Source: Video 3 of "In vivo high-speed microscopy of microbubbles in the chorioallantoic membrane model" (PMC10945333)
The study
The authors inject lipid-shelled Definity microbubbles into the blood of living duck embryos grown outside the shell. They apply focused ultrasound to vessels of the chorioallantoic membrane (CAM) while filming at high speed, to study how stimulated bubbles and small vessels interact at different pressures.

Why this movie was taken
It is one of the single-vessel examples covering a range of pressures and vessel sizes. It shows a vessel 46 µm in diameter given one 5 ms ultrasound pulse (about 1 MHz, 2 MPa peak negative pressure). Single panel, transmitted brightfield, 40x water-immersion objective, no dye or fluorescent marker; red blood cells flow inside the vessel. Filmed at 10,000 frames per second with a 2 µs shutter, too slow to resolve individual bubble oscillations. The printed clock runs from -4.9 to +15.3 ms, 0.1 ms per frame; time 0 is taken to be ultrasound onset, so the pulse should span about 0 to 5 ms. No scale bar; the exact pixel size is unsure.

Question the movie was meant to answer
What, if anything, happens to the bubbles, the vessel wall and diameter, and the blood flow before, during and after the pulse, where and when?

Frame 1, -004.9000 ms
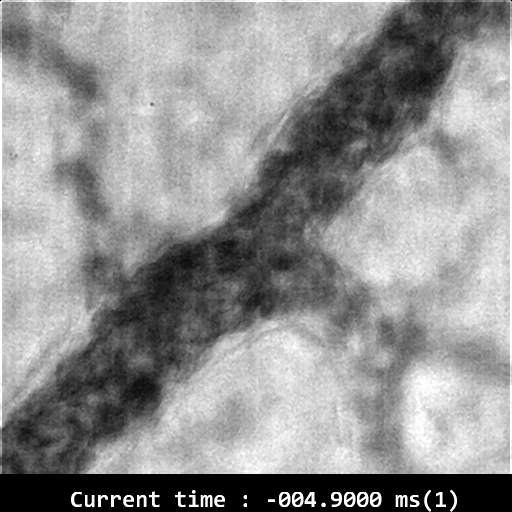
This is a small vessel of the duck embryo's chorioallantoic membrane, the embryo's gas-exchange surface, carrying tightly packed red cells driven by the embryonic heart. Haemoglobin absorption makes the unstained blood dark, so the dark band approximates the perfused lumen. A side branch meets the vessel midway, and narrower, blurred vessels lie nearby, probably capillaries or small branches at other depths. Faint lines parallel to the blood column probably mark the thin wall, an endothelium with sparse support, and adjoining tissue.

The experiment asks what circulating Definity bubbles do to this vessel when ultrasound drives them. At about 1 MHz and 2 MPa, bubbles are expected to expand and collapse violently, and may coalesce, push or pull on the wall, stir the blood or breach the endothelium.

At -4.9 ms, before the pulse, the vessel is at baseline: the blood column is continuous through the junction, its edges are largely smooth, and no blood is evident outside it. The mottling reflects uneven red-cell packing. The darkest clump near the lower wall is many micrometres across, too big for a typical Definity bubble and more likely overlapping red cells. No bubble can be identified with confidence, and one frame cannot show flow direction or speed.

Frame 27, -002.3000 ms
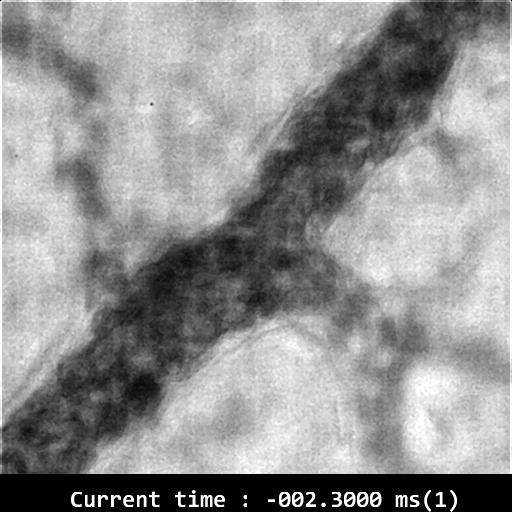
The vessel stays at its pre-pulse baseline, with slow, orderly flow and no sign that bubbles or wall have been disturbed. Over 2.6 ms the red-cell pattern, including the dark clump near the lower wall and the pale gap near the junction, drifts together by about 1-1.3 µm, taking the vessel as 46 µm wide. The drift runs the same way everywhere: from the limb holding the dark clump, through the junction, into the opposite limb. The surrounding tissue shifts several times less, so this is blood moving at about 0.4-0.5 mm/s rather than the whole field moving. That fits slow flow or a low-velocity phase of the heartbeat, but the interval is too short to show a pulse.

The cells keep their arrangement as they drift, as expected for tightly packed blood moving nearly as a plug. The blood column holds its width, and the junction and side branch stay filled. Rapid cell displacement, reversed flow or wall movement after time 0 would therefore stand out against this background. Bubbles still cannot be distinguished among the red cells.

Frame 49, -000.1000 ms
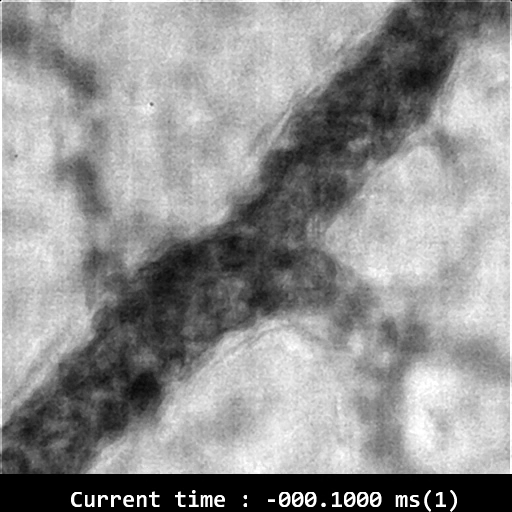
The vessel reaches the last frame before ultrasound onset still at rest, with steady slow flow against which whatever follows can be judged. Across the whole 4.8 ms baseline the red-cell pattern advances about 2-2.5 µm, at an unchanging 0.4-0.5 mm/s, from the limb with the dark clump through the junction into the opposite limb, while the tissue moves only a few tenths of a micrometre. Blood in the small neighbouring vessel moves away from the parent at roughly 0.3 mm/s, and the side branch shows only a faint drift outward. Such diverging flow would suit a vessel that feeds its branches, but the branch movements are too small to settle whether it is arteriolar.

Fine mottling among the red cells varies no more than between neighbouring frames, so cells are being carried rather than stirred. The blood column keeps its calibre, the side branch stays filled and no blood appears outside the wall. Any Definity bubbles present are probably still small and hidden by the densely packed, light-absorbing red cells.

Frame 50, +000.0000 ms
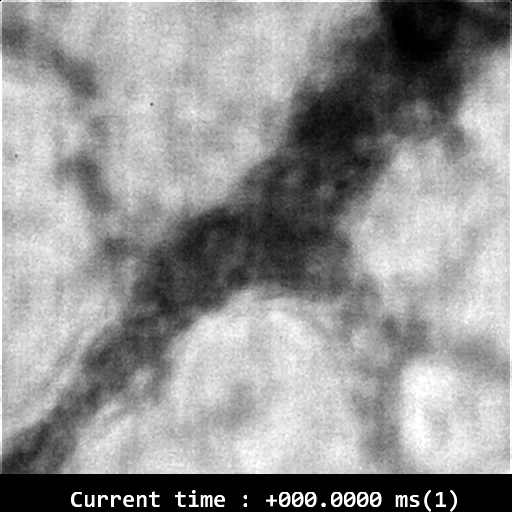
The resting vessel is deformed violently as ultrasound begins, within one 0.1 ms interval, far too fast for muscle tone or the heartbeat, so driven bubbles are probably responsible. In the limb on the dark clump's side of the junction, the blood column shrinks to about a third to a half of its width over most of its length, and to about four fifths beside the junction. The clump is no longer identifiable, and pale pockets open along the old margin, so red cells have been driven out of part of the lumen, with or without the wall folding inward.

In the opposite limb the blood column broadens by about a fifth, and two bodies darker than any blood seen so far appear, each roughly 30-40 µm across. They are very probably expanded or clustered bubbles blocking light: in companion recordings of other vessels, dark round bodies also appear only once ultrasound starts. Tissue beside the junction and the small neighbouring vessel shift about 4-6 µm, largely along the parent toward that limb, which places the force there. In rat brain, driven bubbles likewise displaced tissue beyond the vessel wall (PMC11798480). The wall lines fade, perhaps because the vessel has left focus, so this is not evidence of rupture. More distant vessels barely move, and no leak is certain.

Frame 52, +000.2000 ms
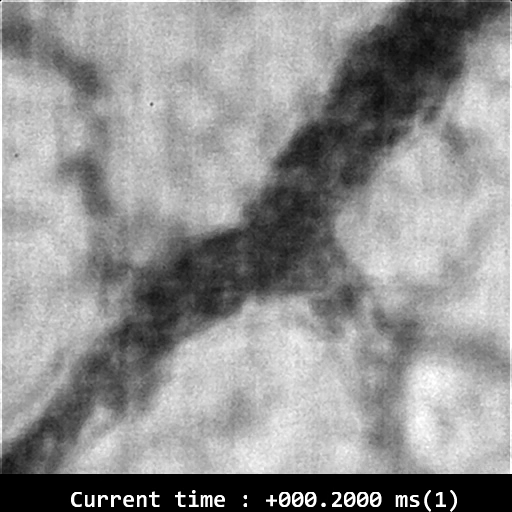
The driven deformation peaks and then begins to reverse while ultrasound should still be on, and blood starts to flow backwards through the junction. The two very dark bodies are gone within 0.1 ms, too fast for packed red cells to disperse but as expected of expanded bubbles collapsing or breaking up. At that moment tissue over most of the field is displaced along the vessel toward the limb that held them, by 6-10 µm nearby and 2-3 µm far away, as if drawn after the collapse. By 0.2 ms it has recoiled about halfway, an elastic response, and that limb has narrowed to slightly below its resting width.

The constricted limb begins to widen again, mostly in the second step and not to its resting width. Between 0.1 and 0.2 ms the red cells in the opposite limb and junction shift 5-8 µm toward the constricted limb. About half of this is the tissue recoil carrying them, leaving flow of tens of mm/s, opposite in direction to the resting flow. Dark cells in the mouth of the side branch move with the surrounding tissue, and no leak is certain.

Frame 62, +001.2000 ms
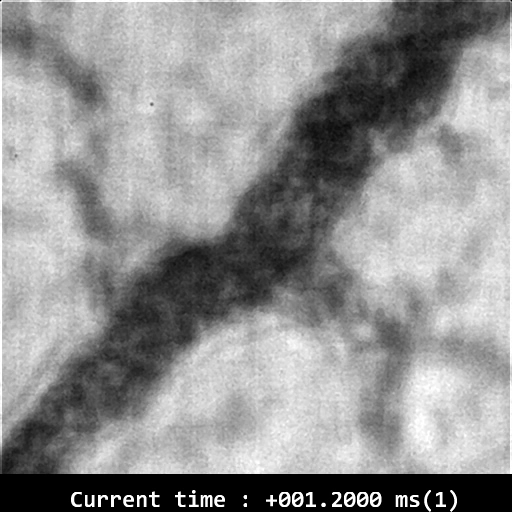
Blood now runs backwards through the vessel, refilling the constricted limb as its lumen re-expands. The dark red-cell mass at the junction moves into the recovering limb by roughly 20 µm over the first 0.7 ms, against the resting direction. Its speed falls from about 25 mm/s at 0.4 ms to about 12 mm/s at 1.2 ms, still tens of times the resting flow, so the heart is not driving it. The limb's blood column regains roughly two thirds to four fifths of its resting width. Elastic recoil probably draws the blood in, though acoustic streaming or radiation force could contribute.

The refill comes from every connected vessel. Blood in the small neighbouring vessel, which had been moving away from the parent, now runs toward it at about 6 mm/s, and cells in the side branch run back toward the junction at about 6-8 mm/s. The diffuse cells at the side-branch mouth are therefore being drawn inward, not spreading out, although a leak cannot be excluded. At the far end of the recovering limb, blood already creeps the other way, toward the junction, at 3-4 mm/s. No violent contraction recurs although ultrasound should still be on, perhaps because the largest bubbles broke up or dispersed.

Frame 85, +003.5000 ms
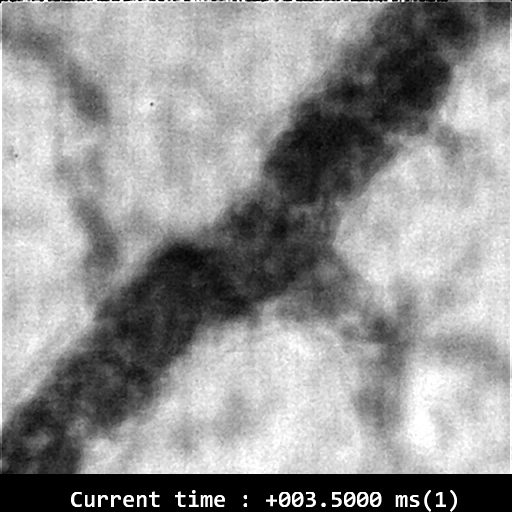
The reversed surge is running down while ultrasound should still be on. Blood in the opposite limb advances about 16-20 µm toward the junction over 2.3 ms, slowing from about 15 mm/s to about 3 mm/s, and near the junction in the recovering limb it slows to below 1 mm/s. This deceleration suggests viscous drag is ending a transient refill as the tissue nears equilibrium; strong, sustained acoustic streaming would be expected to keep the cells moving.

The formerly constricted limb fills further, to about nine tenths of its resting width, and it is being fed from both ends: at its far end, red cells move about 5 µm toward the junction, in the resting direction, at 2-3 mm/s. Dense red cells collect beside the junction between these converging streams. The opposite limb's blood column is by now slightly wider than at rest. Blood in the small neighbouring vessel and the side branch keeps moving toward the parent, slowing to about 1 mm/s in each.

No second contraction or recognisable bubble appears. Cells at the side-branch mouth remain diffuse but do not spread clearly, so leakage is unproven.

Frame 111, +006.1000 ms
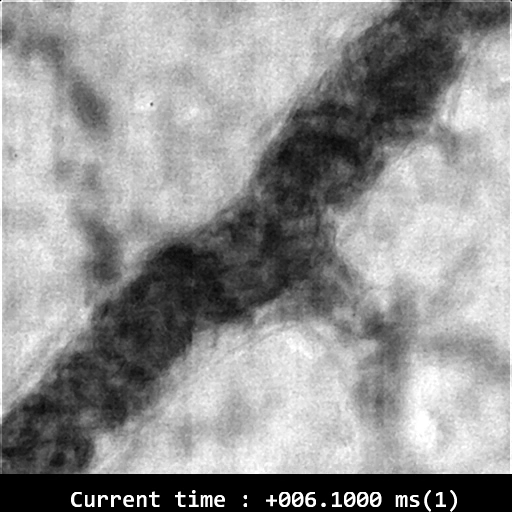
Ultrasound should end near 5 ms, and that is when the vessel wall and adjoining tissue come back into sharp view: between 4.8 and 5.1 ms, fine parallel lines emerge along both sides of the blood column and around the side-branch mouth. The timing suggests that acoustic radiation force held the tissue slightly out of focus during the pulse and released it, so the earlier loss of the lines was probably defocus rather than wall loss. The fine lines may be wall folds or perivascular fibres, partly accentuated by focus.

The shutoff brings no abrupt change in calibre and at most a slight, brief quickening of the blood, part of which is the tissue settling. Over 2.6 ms the dense mass in the opposite limb still flows backwards, toward the junction, by about 6-8 µm (2-3 mm/s), and loosens into a crescent. Meanwhile the far end of the recovering limb advances about 4 µm toward the junction from the other side, so the two streams keep converging. Blood in the small neighbouring vessel keeps advancing toward the parent at 1-2 mm/s.

The restored outlines run fairly continuously, and the diffuse cells at the side-branch mouth lie mostly within them. That weakens the case for gross leakage but cannot exclude small breaches. No bubble is identifiable.

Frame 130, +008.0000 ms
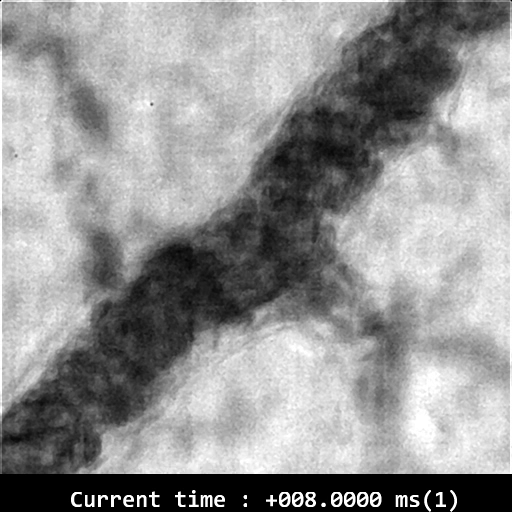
With the pulse over, the vessel is slowly relaxing, and the formerly constricted limb is refilling from both ends. At its far end, a rounded mass of red cells advances about 3-4 µm toward the junction over 1.9 ms (roughly 2 mm/s), partly closing the notch that separates it from the next mass. In the opposite limb the blood still runs backwards toward the junction by about 3 µm, at 1.5-2 mm/s, as the crescent breaks into smaller clumps. Between the two streams, the dense cells beside the junction come to rest and begin to turn: about here the reversed flow stops and the resting direction starts to return.

The blood column widens slightly, by about half a micrometre to a micrometre or more in places, and the opposite limb is already broader than before the pulse. Widening therefore probably makes room for the converging blood. Blood in the small neighbouring vessel creeps another 2-3 µm toward the parent, and the side branch also drains toward it, more slowly.

The wall outlines stay sharp and fairly continuous, and the cells at the side-branch mouth do not spread, further weakening the case for gross leakage. No bubble is identifiable.

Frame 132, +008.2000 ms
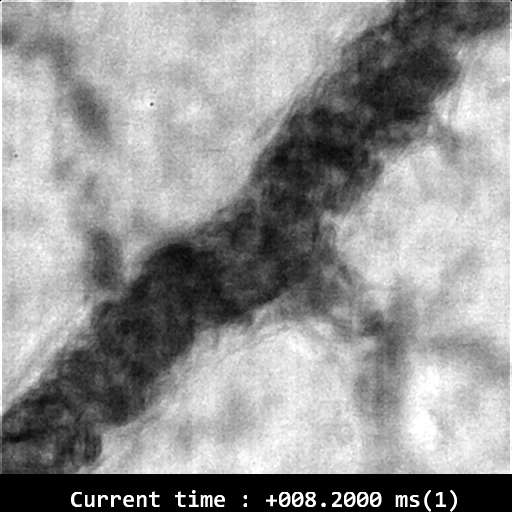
The vessel's slow refilling continues over this 0.2 ms, and no new bubble collapse, wall jerk or blood surge occurs about 3 ms after the expected end of the pulse. Although no feature moves by more than a few tenths of a micrometre, the red-cell pattern as a whole still converges: cells at the far end of the recovering limb shift about 0.3 µm toward the junction and those in the opposite limb about 0.2 µm toward it from the other side, roughly 1-2 mm/s in each.

The blood column keeps its calibre, and the cells at the side-branch mouth do not spread. The fine wall lines beneath the junction look slightly softer, but one frame cannot separate a small shift in tissue depth from ordinary variation, so this is not evidence of wall damage. No bubble is identifiable.

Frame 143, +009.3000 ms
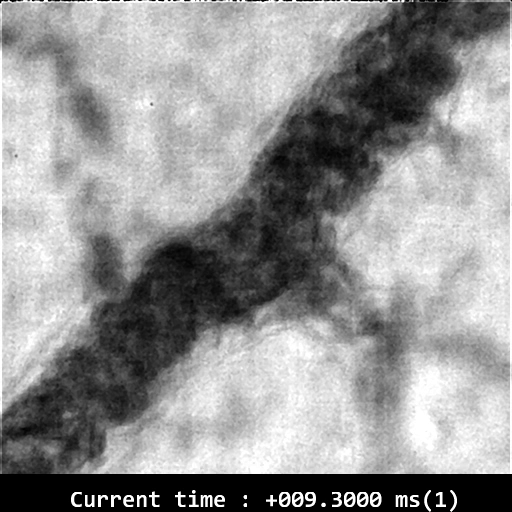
The slow refilling of the formerly constricted limb continues from both ends, about 4 ms after ultrasound should have stopped. The rounded red-cell mass at its far end advances roughly 2 µm toward the junction over 1.1 ms, near 2 mm/s. As it advances, its smooth outline becomes more irregular and paler patches open inside it, suggesting that packed cells are separating and rearranging as well as being carried along.

The dense cells beside the junction now move in the resting direction too, at about 0.5-1 mm/s, so the recovery of flow direction is spreading from the far end toward the junction. In the opposite limb the blood still runs backwards, but only at 0.5-1 mm/s and slowing. Blood in the small neighbouring vessel creeps about 1 µm toward the parent. The blood column widens by about half a micrometre, close to the limit of measurement, as expected if the wall is still relaxing while blood arrives from both sides.

Blood at the side-branch mouth does not spread, and no new contraction or identifiable bubble appears.

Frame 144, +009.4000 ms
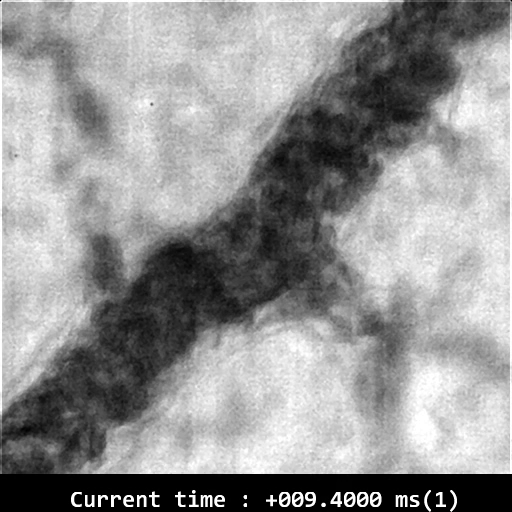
The vessel does not visibly change over this single 0.1 ms step, so about 4.4 ms after the expected end of the pulse there is no new bubble collapse, wall jerk or burst of flow. Red-cell masses in both limbs, the paler pocket within the opposite limb's blood and the dark segments in the small neighbouring vessel stay in place to within about a micrometre. That excludes local flow only above roughly 10 mm/s; the earlier creep near 2 mm/s would carry cells just 0.2 µm, so it may well be continuing.

The dense cells look slightly paler and some cell edges crisper, but the whole field changes in contrast, so this does not show cells separating or haemoglobin being lost. The blood column keeps its calibre, the wall lines persist, and cells at the side-branch mouth do not spread. No bubble is identifiable.

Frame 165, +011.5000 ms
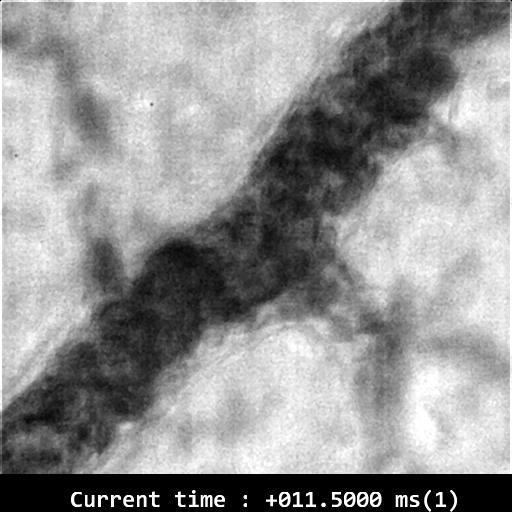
The vessel is recovering its resting flow direction about 6.5 ms after the expected end of the pulse. Throughout the formerly constricted limb, red cells now move toward the junction: by about 4 µm over 2.1 ms at the far end (about 2 mm/s), 2-3 µm midway and 1.5 µm beside the junction (under 1 mm/s). In the opposite limb the backward flow fades almost to nothing, with less than 1 µm of further movement.

More blood enters the far end than leaves through the junction, so the limb is still filling. Its blood column widens by up to about 2 µm at the far end and about half a micrometre elsewhere, roughly enough to hold the surplus, which points to a relaxing or dilating wall rather than cells merely packing up. The opposite limb's column stands about 10-20% wider than at rest. Blood in the small neighbouring vessel creeps 1-2 µm toward the parent, and the side branch also moves very slowly toward it. Residual wall relaxation drawing blood in would explain all these movements, though a returning pressure gradient could add to the main stream.

The wall outlines hold, cells at the side-branch mouth do not spread, and no bubble is identifiable.

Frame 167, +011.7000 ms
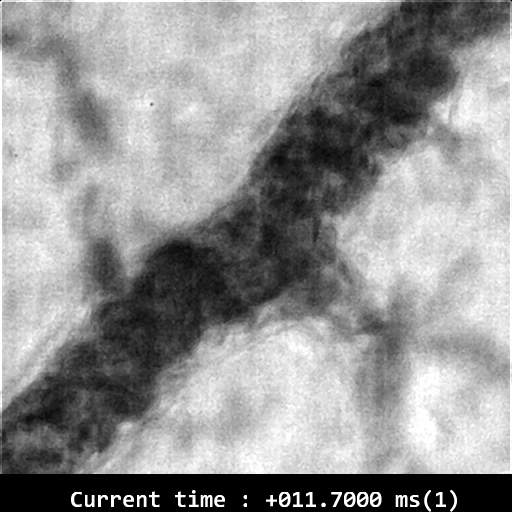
The vessel's recovering flow continues quietly over this 0.2 ms, so about 6.7 ms after the expected end of the pulse there is still no delayed bubble collapse, wall jerk or renewed surge of blood. The red-cell pattern in the formerly constricted limb shifts about 0.2-0.4 µm toward the junction, in the resting direction (about 2 mm/s at the far end and 1 mm/s beside the junction). In the opposite limb the blood is almost stationary, as expected when backward flow is giving way to forward flow.

A narrow dark sliver at the inner angle between the opposite limb and the side branch stays fixed throughout and looks slightly crisper by the end. It is probably a wall fold or a trapped cell seen edge-on, with its sharpening a matter of focus rather than fresh damage. The blood column keeps its calibre, cells at the side-branch mouth do not spread, and no bubble is identifiable.

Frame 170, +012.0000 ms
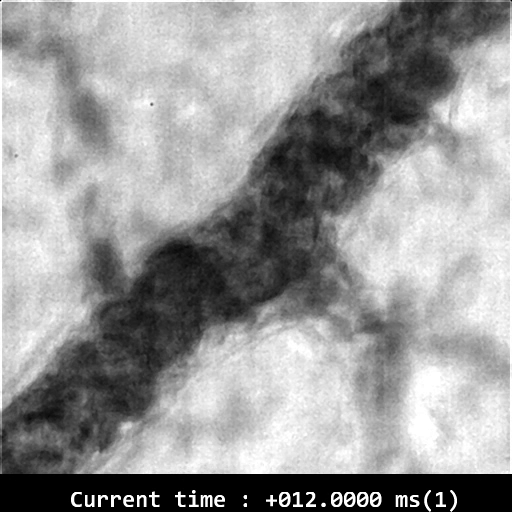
The vessel changes only by its slow recovering flow over this 0.3 ms, so about 7 ms after the expected end of the pulse there is still no delayed bubble collapse, wall jerk or renewed surge of blood. Red cells in the formerly constricted limb shift about 0.3-0.6 µm toward the junction, again near 2 mm/s at the far end and slower beside the junction, while those in the opposite limb stay in place.

Beyond its mouth, the side branch meets several blurred, probably deeper small vessels. The dark knot at that meeting point and the streaks of blood beyond it hold their positions and widths here, so blood is neither rushing out through this route nor visibly pooling around it. Since the pulse, the slow movement in this branch has been toward the parent, so it has not been draining the vessel. The slight gain in crispness affects the whole field, so it does not indicate a change in the cells or wall. No bubble is identifiable.

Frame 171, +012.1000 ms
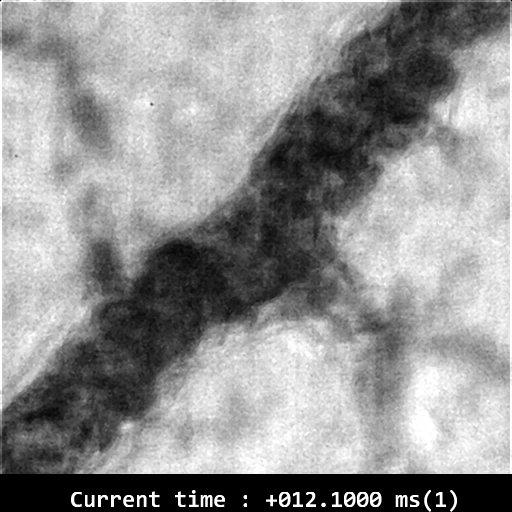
The vessel shows no resolvable change over this single 0.1 ms step, so about 7.1 ms after the expected end of the pulse there is still no delayed bubble collapse, wall jerk or fresh surge of blood. In the opposite limb, the dense red-cell mass, the paler pocket near the junction and the dark sliver at the side-branch angle keep their places to within about a micrometre. So do the masses in the recovering limb and the dark segments in the small neighbouring vessel. That excludes only local flow above roughly 10 mm/s; the slow creep near 2 mm/s would carry cells just 0.2 µm and could be continuing.

The red cells and surrounding tissue look grainier together, which points to image texture rather than cells breaking up or haemoglobin escaping. The blood column keeps its calibre, no blood spreads beyond the wall lines, and no bubble is identifiable.

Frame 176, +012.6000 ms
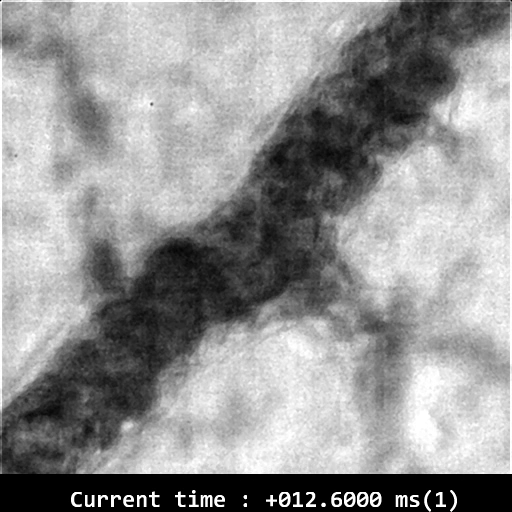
The formerly constricted limb keeps filling in the resting flow direction, and over this 0.5 ms the movement is large enough to follow. About 7.6 ms after the expected end of the pulse its red-cell masses shift about 1 µm toward the junction at the far end (2 mm/s) and about 0.4 µm beside the junction (0.8 mm/s). The redistribution has therefore neither sped up nor faded. The opposite limb is nearly at a standstill, and no delayed bubble collapse, wall jerk or renewed surge of blood occurs.

A small bright spot at the far-end margin of this limb stays against the wall. It is probably a cell-free pocket or a refractile fold rather than a trapped bubble, though its nature is uncertain. The blood column has not regained its pre-pulse outline: its margin is still scalloped, and in the opposite limb it is wider than at rest. Cells at the side-branch mouth do not spread, so there is still no sign of gross leakage.

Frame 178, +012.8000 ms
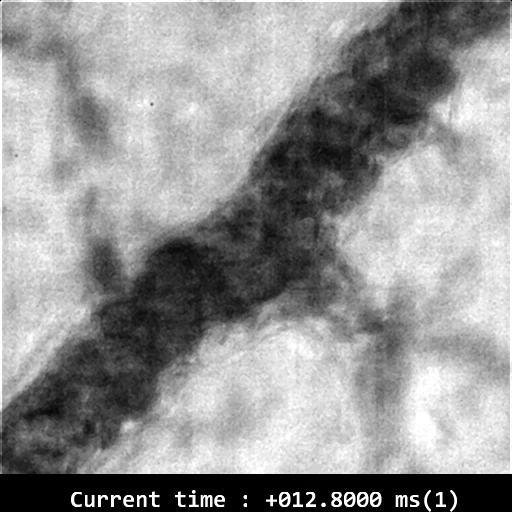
The recovering limb goes on filling over this 0.2 ms while the opposite limb is at a standstill, so about 7.8 ms after the expected end of the pulse there is still no delayed bubble collapse, wall jerk or renewed surge of blood. Red cells in the formerly constricted limb shift about 0.2-0.4 µm toward the junction, at 1-2 mm/s. In the opposite limb, the dense red-cell clumps, the paler pockets between them and the scalloped margin of the blood column keep their places to about a tenth of a micrometre: its backward flow has died away.

Rounded outlines within the opposite limb's blood look slightly crisper and are probably single or overlapping red cells. The whole field changes contrast with them, so they are not evidence of cells separating or of bubbles forming. The blood column keeps its calibre, and no blood spreads from the side-branch mouth.

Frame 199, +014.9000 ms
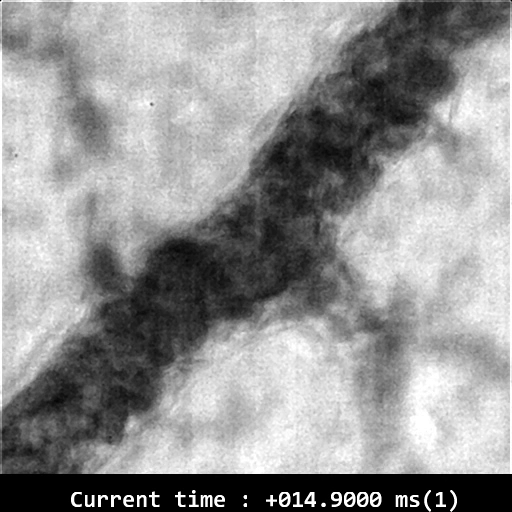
The vessel's flow has largely returned to its resting direction nearly 10 ms after the expected end of the pulse. At the far end of the formerly constricted limb, the dark streak among the red cells and the ragged lower margin advance steadily toward the junction by roughly 4 µm over 2.1 ms, about 2 mm/s. Cells beside the junction move nearly 2 µm the same way (about 0.9 mm/s), and the part of the opposite limb next to the junction has begun to move forward at about 0.3 mm/s. Farther along that limb the blood is still at a standstill.

More blood thus still enters than leaves, and the limb widens by about 1 µm over its far and middle parts, to slightly beyond its resting width; the opposite limb is about 10-20% wider than at rest. Blood in the small neighbouring vessel moves only about 1 µm closer to the parent and has slowed markedly. A dilating wall storing the incoming blood, with a forward pressure gradient restored behind it, fits this pattern, though neither is measured directly.

The bright spot at the far-end margin narrows as cells advance beside it, which suits a cell-free pocket better than a fixed wall fold. No blood spreads beyond the wall lines, and no bubble is identifiable.

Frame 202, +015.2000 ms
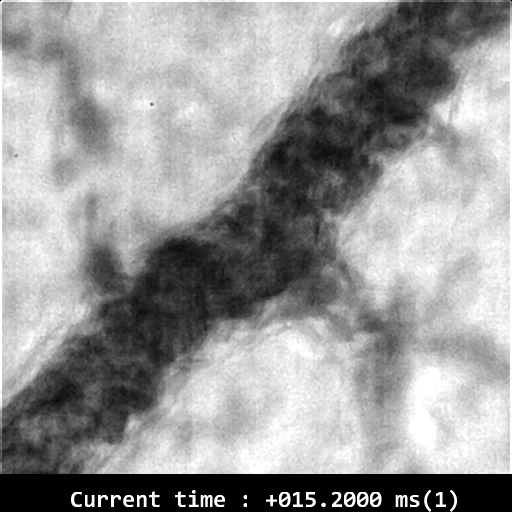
The vessel changes only by its slow forward flow over this 0.3 ms, so about 10 ms after the expected end of the pulse there is still no delayed bubble collapse, wall jerk or renewed surge of blood. Red cells in the formerly constricted limb shift about 0.2-0.6 µm toward the junction (2 mm/s at the far end), and those in the opposite limb shift at most about 0.1 µm, now in the resting direction. Cell outlines sharpen, but so does the surrounding tissue, which argues against cells separating.

With the recording nearly over, the blood column remains continuous but keeps its scalloped outline, rearranged cells and, in the opposite limb, a greater width than before the pulse. The vessel has regained its flow direction but not its resting state. No blood spreads beyond the wall lines, yet small endothelial breaches or slow leakage could escape notice in unlabelled blood over about 15 ms. No bubble is identifiable.

